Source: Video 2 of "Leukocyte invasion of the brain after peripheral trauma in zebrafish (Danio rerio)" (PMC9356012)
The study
The authors cut the tail tip of zebrafish larvae at 3 days post-fertilization as a model of peripheral trauma, then examine leukocytes, inflammation and cell death in the head, and behaviour. They also use il1b mutants, in which this inflammatory cytokine is disrupted.

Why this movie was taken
It belongs to a set comparing leukocyte activity in the head of larvae with and without tail injury, in normal and il1b mutant fish. By the supplementary legend this larva had its tail amputated; the main text numbers the videos differently, so the uninjured control cannot be fully excluded. It is a light-sheet time-lapse of an anaesthetised, agarose-mounted Tg(kdrl:GFP;coro1a:DsRed) larva at 4 days post-fertilization, about one day after the injury step. kdrl:GFP marks blood vessel endothelium (apparently white here), coro1a:DsRed marks leukocytes (apparently magenta). Pigment can autofluoresce. Single panel; red arrows added by the authors point to selected leukocytes. Frame interval and scale are not given.

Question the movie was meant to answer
How do leukocytes in the head behave over time, and where are they relative to the brain and its blood vessels?

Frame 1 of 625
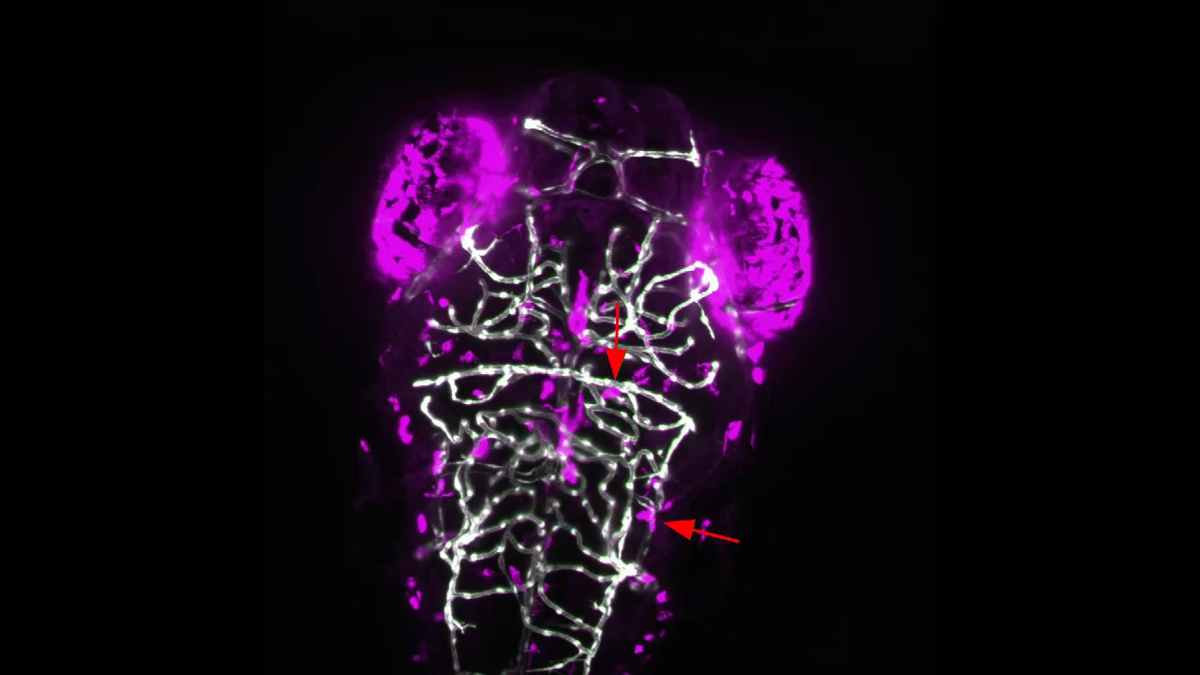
The head of this 4-day larva, seen from above, holds a brain threaded by a young vascular network and patrolled by innate immune cells. kdrl:GFP outlines endothelial tubes, with bright swellings that are probably the cell bodies around endothelial nuclei. Paired vessels and their branches supply the midbrain, a large vessel crosses behind it, and a ladder of finer vessels runs through the hindbrain. coro1a encodes an actin regulator expressed across leukocytes, so coro1a:DsRed does not separate neutrophils, macrophages and microglia, the brain's resident macrophages.

The experiment asks whether a wound at the far end of the body, about a day earlier, changes how these cells behave in the head, perhaps through Il1b, which can spread inflammatory signalling.

Leukocytes already occupy several compartments. Small, irregular cells lie between midbrain vessels, where microglia would be expected, while others are scattered along the outer flanks of the head. One arrowed cell sits beside the large transverse vessel, the other against a vessel at the hindbrain's lateral edge. In projection, neither can be called inside or outside a vessel. The intense eye signal is probably pigment autofluorescence, and some elongated midline patches may be too. One frame cannot show whether injury recruited any of these cells.

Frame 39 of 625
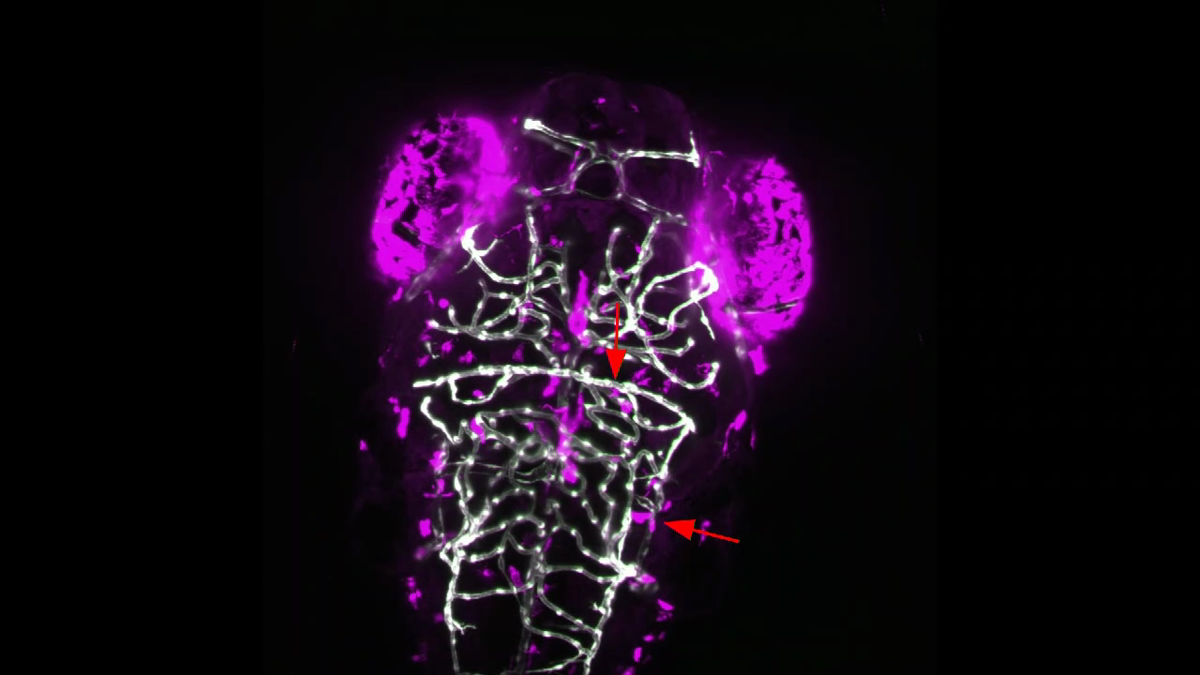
The leukocytes are now crawling while the vessels around them hold still, so these displacements are true migration rather than drift of the head. The cell arrowed at the large transverse vessel barely moves at first, then becomes more compact and shifts backward and slightly outward along a fine branch behind that vessel, leaving a small body beside the transverse vessel. At the hindbrain's edge the second arrow marks what is probably two touching leukocytes: a narrow outer one that keeps its place along the lateral vessel, and a broad inner one that pulls away from it toward the midline, presumably by actin-driven protrusion at its leading edge. On the opposite side, another leukocyte moves forward to a vessel loop, and flank cells change shape.

Small, irregular cells between the midbrain vessels mostly keep their positions, as expected if they are microglia surveying locally, though the label cannot identify them. The long midline patches also stay fixed, which strengthens the pigment explanation. The inward movement could be an early step toward entering brain tissue, but projection hides depth, and nothing here ties the movement to the tail wound.

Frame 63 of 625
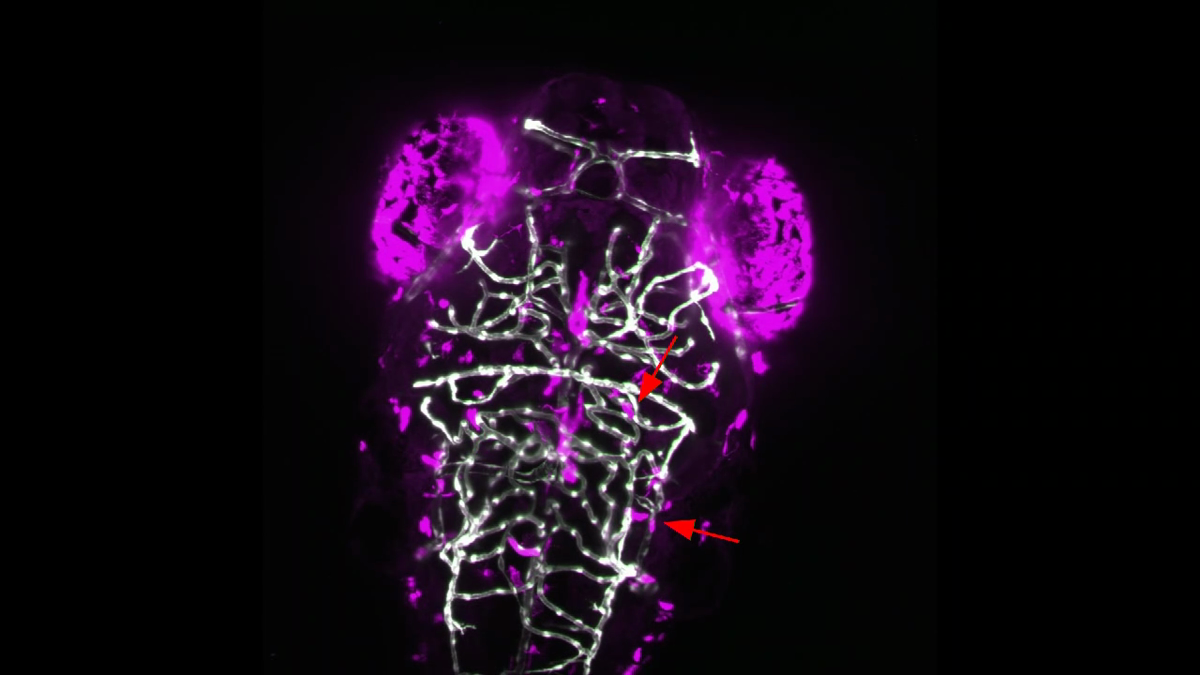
The most abrupt change is in the hindbrain, where a leukocyte-marked body appears beside the midline at about frame 53 as a smooth crescent following the curve of a small vessel loop. The movie holds each recorded time point for about 12 frames, and the crescent has so far been caught only once, so it may have stopped or been imaged in passing. With no visible crawl toward that spot, a blood-borne cell moulded by the lumen would fit; it could equally have crawled quickly between time points or risen from deeper tissue onto the vessel's outer surface.

The upper arrowed cell migrates more slowly and lengthens along the fine branch behind the transverse vessel, suggesting that it uses the vessel as a track, inside or outside. The small body it left near that vessel stays put, so it is a separate cell or fixed signal rather than a trailing part. Across the midline, the leukocyte at the vessel loop also edges forward along the bend.

At the hindbrain's edge, the inner leukocyte now separates from its stationary outer partner, and its tip reaches the neighbouring longitudinal vessel. Most midbrain cells hold their positions, consistent with local surveillance.

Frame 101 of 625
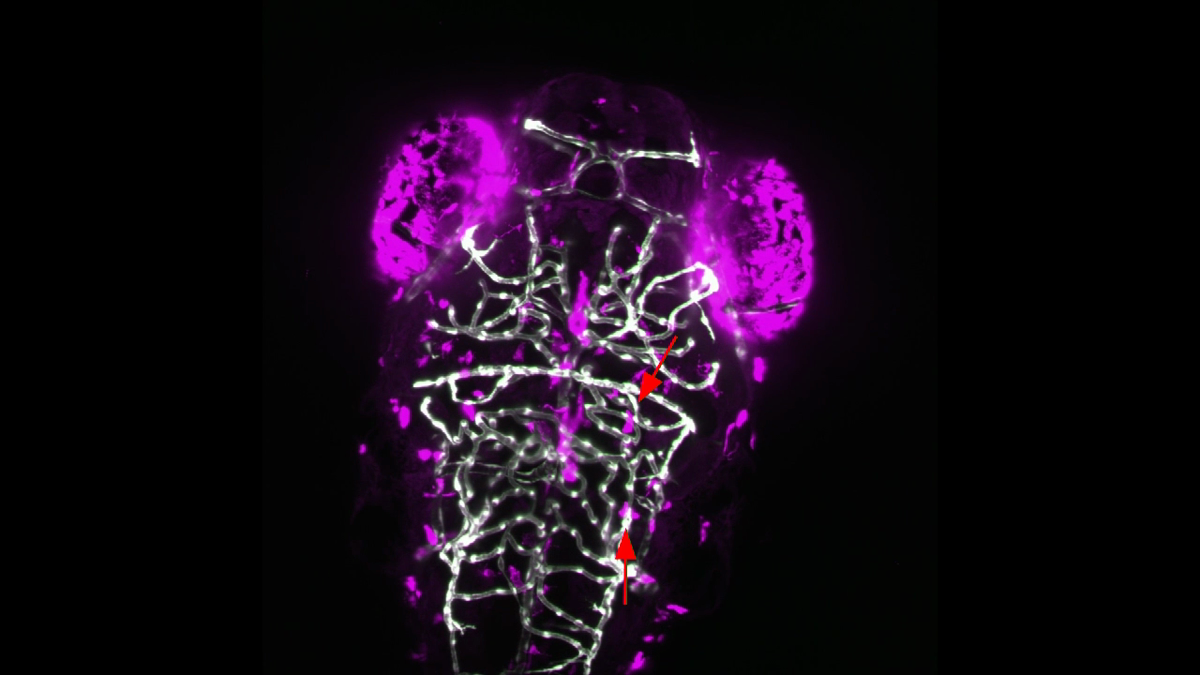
The crescent-shaped leukocyte beside the hindbrain midline is gone by frame 65, leaving the small vessel loop intact. Appearance at a single recorded time point, in a shape matching the loop, best fits a blood-borne cell in the lumen, either briefly lodged or caught while passing, though a move out of the imaged depth remains possible.

At the hindbrain's edge, the inner leukocyte has left its outer partner and settles on the neighbouring longitudinal vessel, straddling it with short projections on both sides; the authors' arrow now follows this cell. The outer one keeps its place. Adhesion to the endothelium or perivascular matrix could hold the inner cell, but overlap cannot show whether it crossed the wall.

The upper arrowed leukocyte continues slowly backward along its fine branch, becoming shorter and wedge-shaped, which supports vessel-guided crawling. On the opposite flank, a leukocyte lying outside the hindbrain creeps backward and slightly inward toward the lateral vessels. Most midbrain cells remain local.

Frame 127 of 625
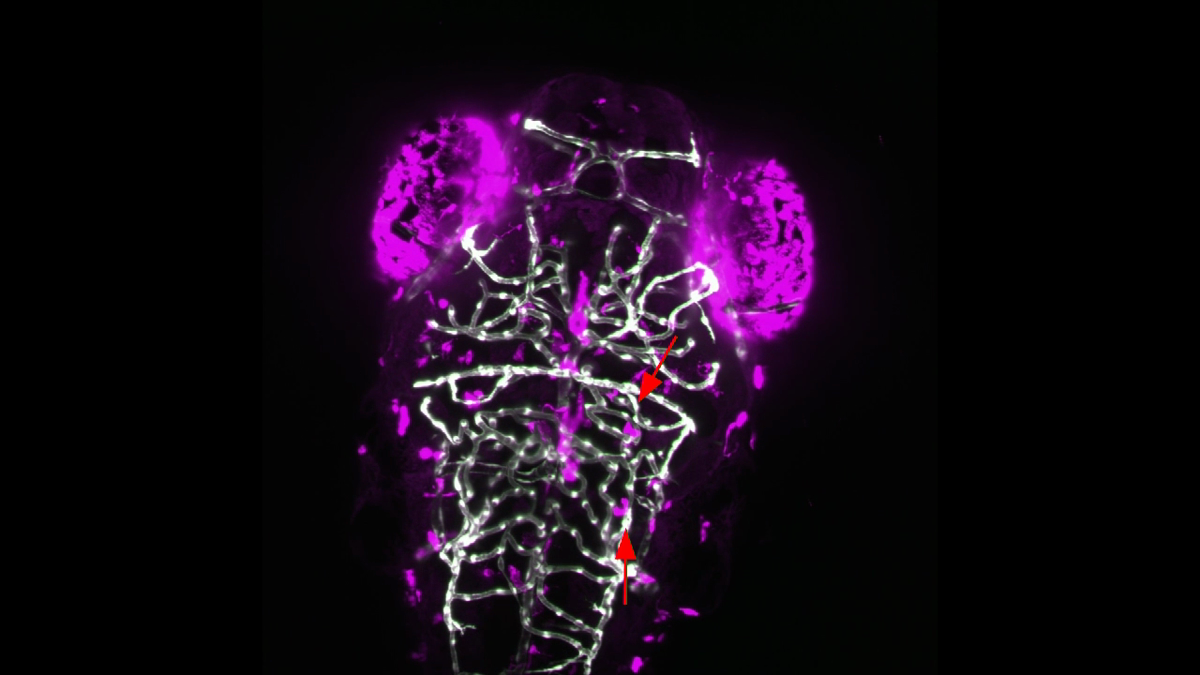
The leukocyte arrowed on the hindbrain's longitudinal vessel is now moving to the brain-facing side. It straddles the vessel until about frame 114, then its body lies along the medial edge, hooked and still touching the wall. This fits actin-driven crawling around the outside of the tube, or emergence through it toward brain tissue. Because depth is projected, the cell could also simply be passing above or below.

The upper arrowed cell edges a little farther back along its fine branch and broadens into a triangle, probably by spreading against the vessel. Across the midline, another leukocyte that had moved forward reaches the vessel loop behind the transverse vessel and by frame 118 lies across its wall, with parts on both sides, as if crawling over or under the tube.

Near that side's lateral vessels, a rounded cell and an elongated one are seen at one recorded time point only, from about frame 115 to 126. Like the earlier crescent, they may be blood-borne cells, though movement through depth remains possible. Most midbrain cells stay local.

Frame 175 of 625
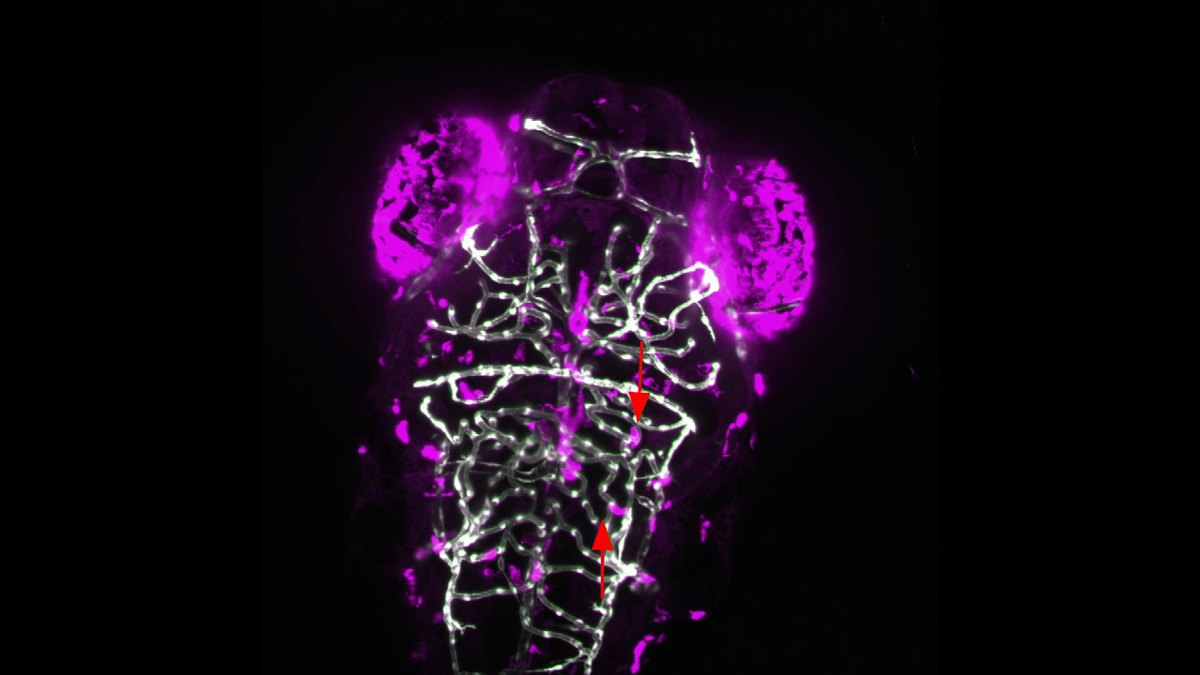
The arrowed hindbrain leukocyte is remodelling rather than travelling far. Up to about frame 151 it stays hooked against the longitudinal vessel. By frame 159 it has flattened into a smooth transverse crescent between that vessel and a neighbouring, more medial one, and it keeps this shape at the next time point. It could be bridging tissue between two tubes, or moulded to a short connecting vessel.

The upper arrowed cell narrows from a triangle into an oval and slips slightly backward along the vessel curve, still consistent with vessel-guided crawling. Across the midline, the leukocyte that lay across the vessel loop has drawn its whole body into the space the loop encloses. Passing the tube sideways with the vessel unchanged favours crawling outside the lumen.

On that same side, a flank leukocyte has crept backward and inward until it overlaps the junction of the lateral vessels, at the border of the hindbrain.

Short-lived cells recur on the network, each for one recorded time point: one on a lateral vessel and another behind the transverse vessel at about 139–152, and two over posterior hindbrain vessels at about 165–176. Repeated appearances directly over vessels strengthen the case for circulating leukocytes, though projection cannot prove a luminal position.

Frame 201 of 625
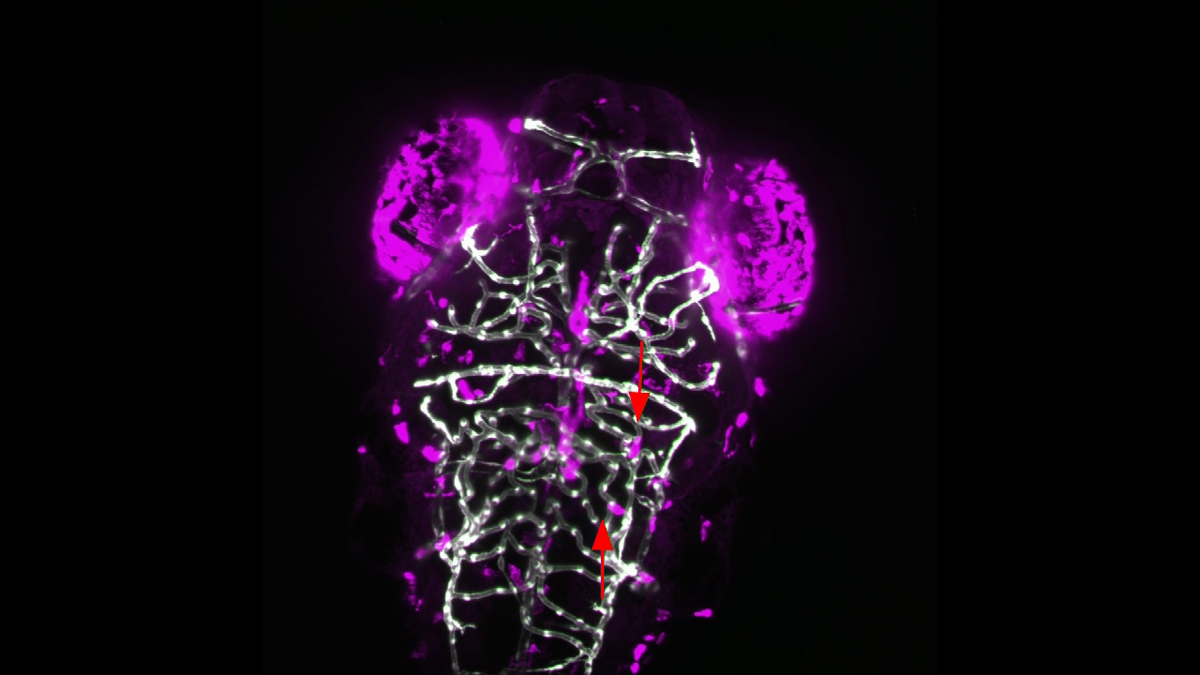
Leukocytes keep moving through the hindbrain's vascular network, and the newest arrivals take the shape of the vessels they overlie. The two cells over the posterior hindbrain vessels are gone by frame 179. At that time point one leukocyte forks where a vessel branches, another fills a U-shaped bend just behind the upper arrowed cell, and a third lies along a vessel nearer the midline. All three have vanished by 189. This matching of shape to tube is the best evidence so far for blood-borne cells deforming inside the lumen, then being carried on by flow. Two rounded cells then appear over vessels beside the midline. With only one recorded time point for each group, pause times cannot be read and arrivals only look simultaneous.

The upper arrowed leukocyte elongates and creeps backward to a vessel junction, a slow displacement that suggests crawling. The lower one stays against its vessel, only shortening and tilting slightly, with no clear entry into brain tissue. On the opposite side, the former flank leukocyte turns on the lateral vessel junction and edges further inward along it.

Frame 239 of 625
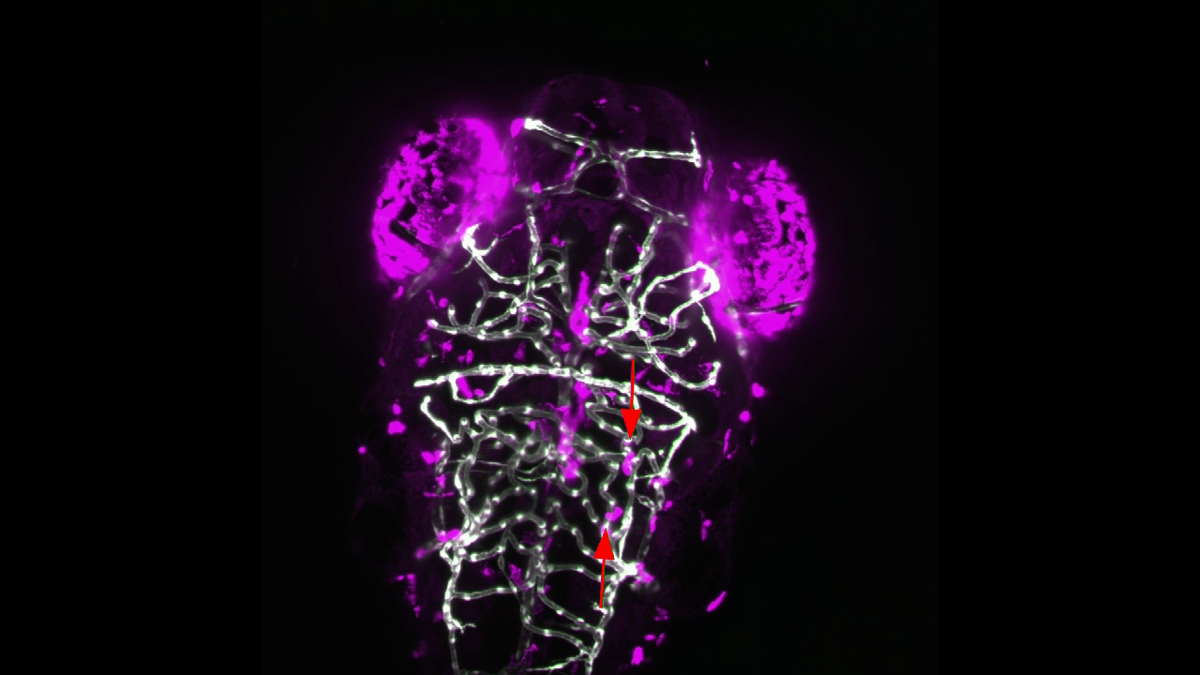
The two arrowed leukocytes keep crawling and reshaping along hindbrain vessels while faster-moving neighbours disappear. The upper one holds near the junction until about frame 226, then moves backward past it and, by 239, lies stretched and two-lobed on the longitudinal vessel. Pausing, lengthening and advancing along the same tube fits actin-driven crawling, perhaps slowed where the cell must squeeze through or change branch.

The lower leukocyte rounds up, bends into a crescent at about 227 and by 239 is two-lobed, its inner lobe lying over the next, more medial vessel. A separate patch on that vessel just behind it appears at 239 and is probably a blood-borne cell rather than its extension. The main body has barely advanced, so entry into brain tissue is still unproven.

Of the two rounded cells beside the midline, one is gone by 203 and the other lies slightly farther back before being lost by 215. Two bright, elongated bodies line the lateral vessels at the hindbrain's edge only at 203–214, again compatible with passage in flow.

On the opposite side, the former flank leukocyte lies along the outer face of the lateral vessel junction. Most midbrain cells stay local.

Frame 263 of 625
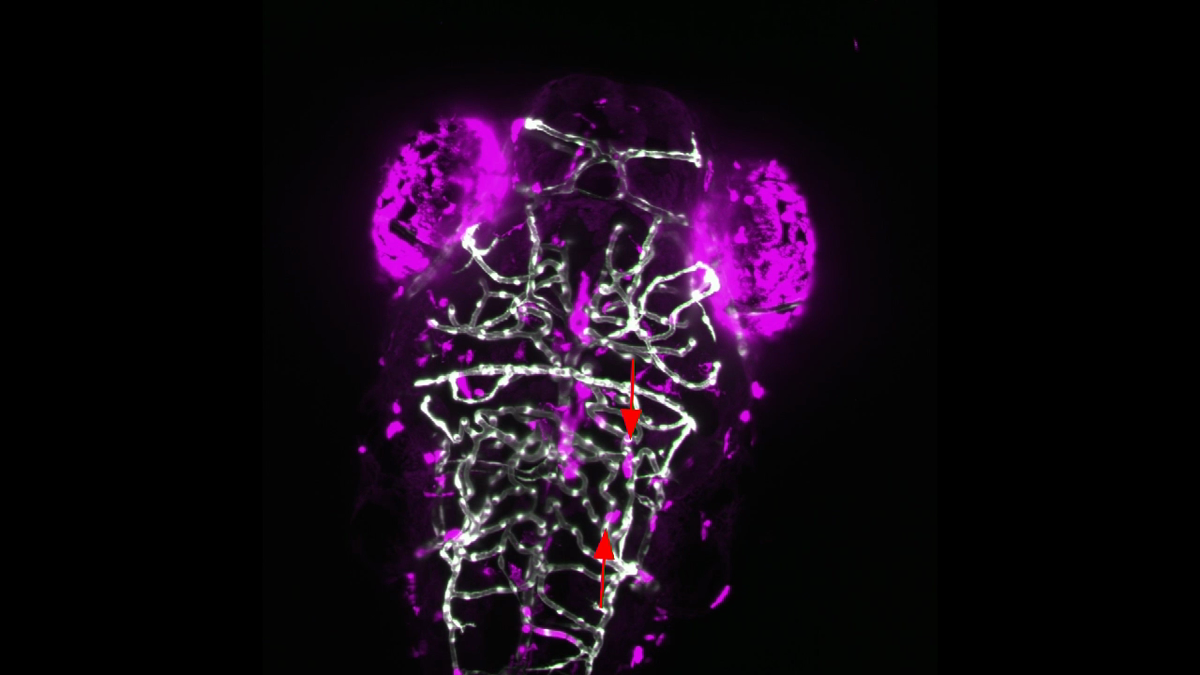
Blood-borne leukocytes again seem to be passing through the hindbrain network. From about frame 253 coro1a signal fills a long stretch of a posterior cross-vessel, following its gentle curve, with a rounded patch at its medial end and another just ahead. This close match to the tube supports a luminal position. The stretch is several times longer than a typical leukocyte here, so it could be one cell drawn out in a narrow capillary, several in file, or a moving cell smeared during acquisition. Another leukocyte appears on a fine branch behind the transverse vessel. All still show at 263, but that is a single recorded time point, so lasting arrest is not shown.

The lower arrowed leukocyte draws in its two lobes and is compact again, now lying over the more medial vessel, and the separate patch just behind it has gone. It has taken a small step inward from the longitudinal vessel, but overlap with a tube leaves its depth unknown. The upper one merges its two lobes into a smooth spindle along the longitudinal vessel and edges backward, consistent with continued guided crawling.

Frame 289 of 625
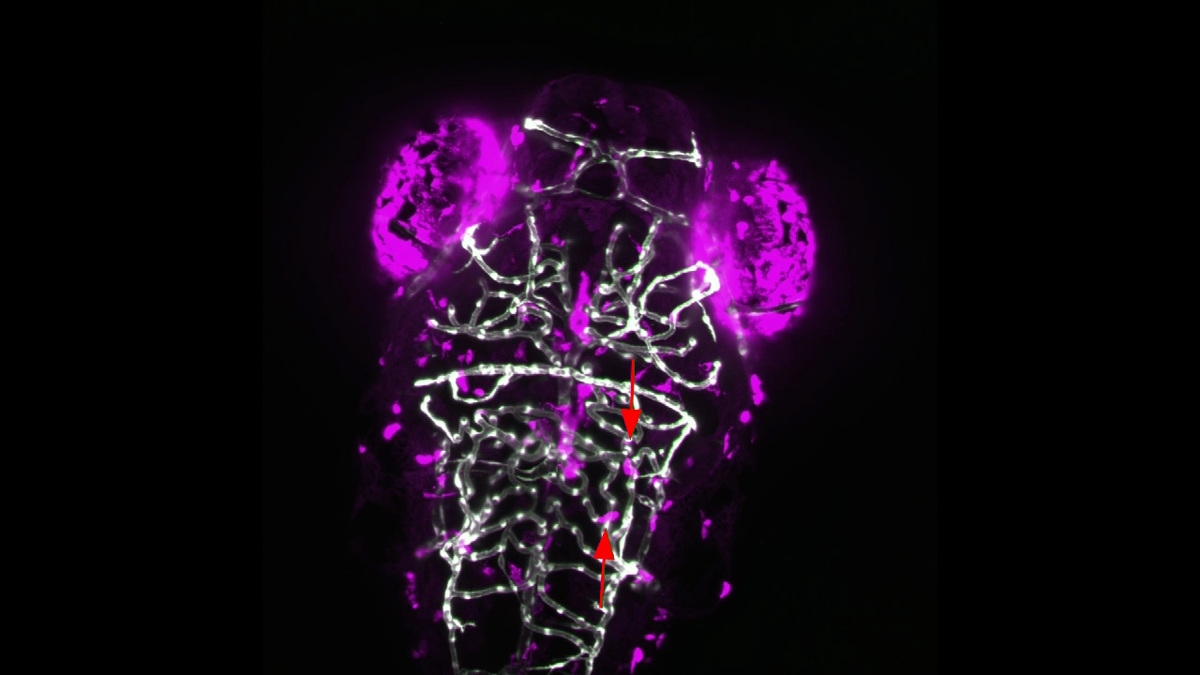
Leukocytes are still passing briefly through the hindbrain vessels. The long stretch of coro1a signal in the posterior cross-vessel is gone by frame 265, so it was not a lasting plug. Several patches then line the neighbouring vessel near the midline and smaller ones the lateral vessels; all are gone by 277. They could be the same cells carried onward or new arrivals. A rounded cell follows behind the transverse vessel across the midline, seen only from 277 to 288.

On that side, the former flank leukocyte is crossing the lateral vessel junction. Its outer body shrinks while coro1a signal appears on the inner side, and by 289 only a trace remains outside. A cell passing over, under or between the joined tubes fits this handover, carrying it from the flank to the hindbrain side.

The lower arrowed leukocyte flattens crosswise, and by 289 it reaches toward the end of a still more medial vessel. This repeated stretching could follow a small connecting vessel or simply tissue, but its body hardly advances. The upper cell shortens on its vessel with little progress. A spindle-shaped flank leukocyte rounds up, while most midbrain cells stay local.

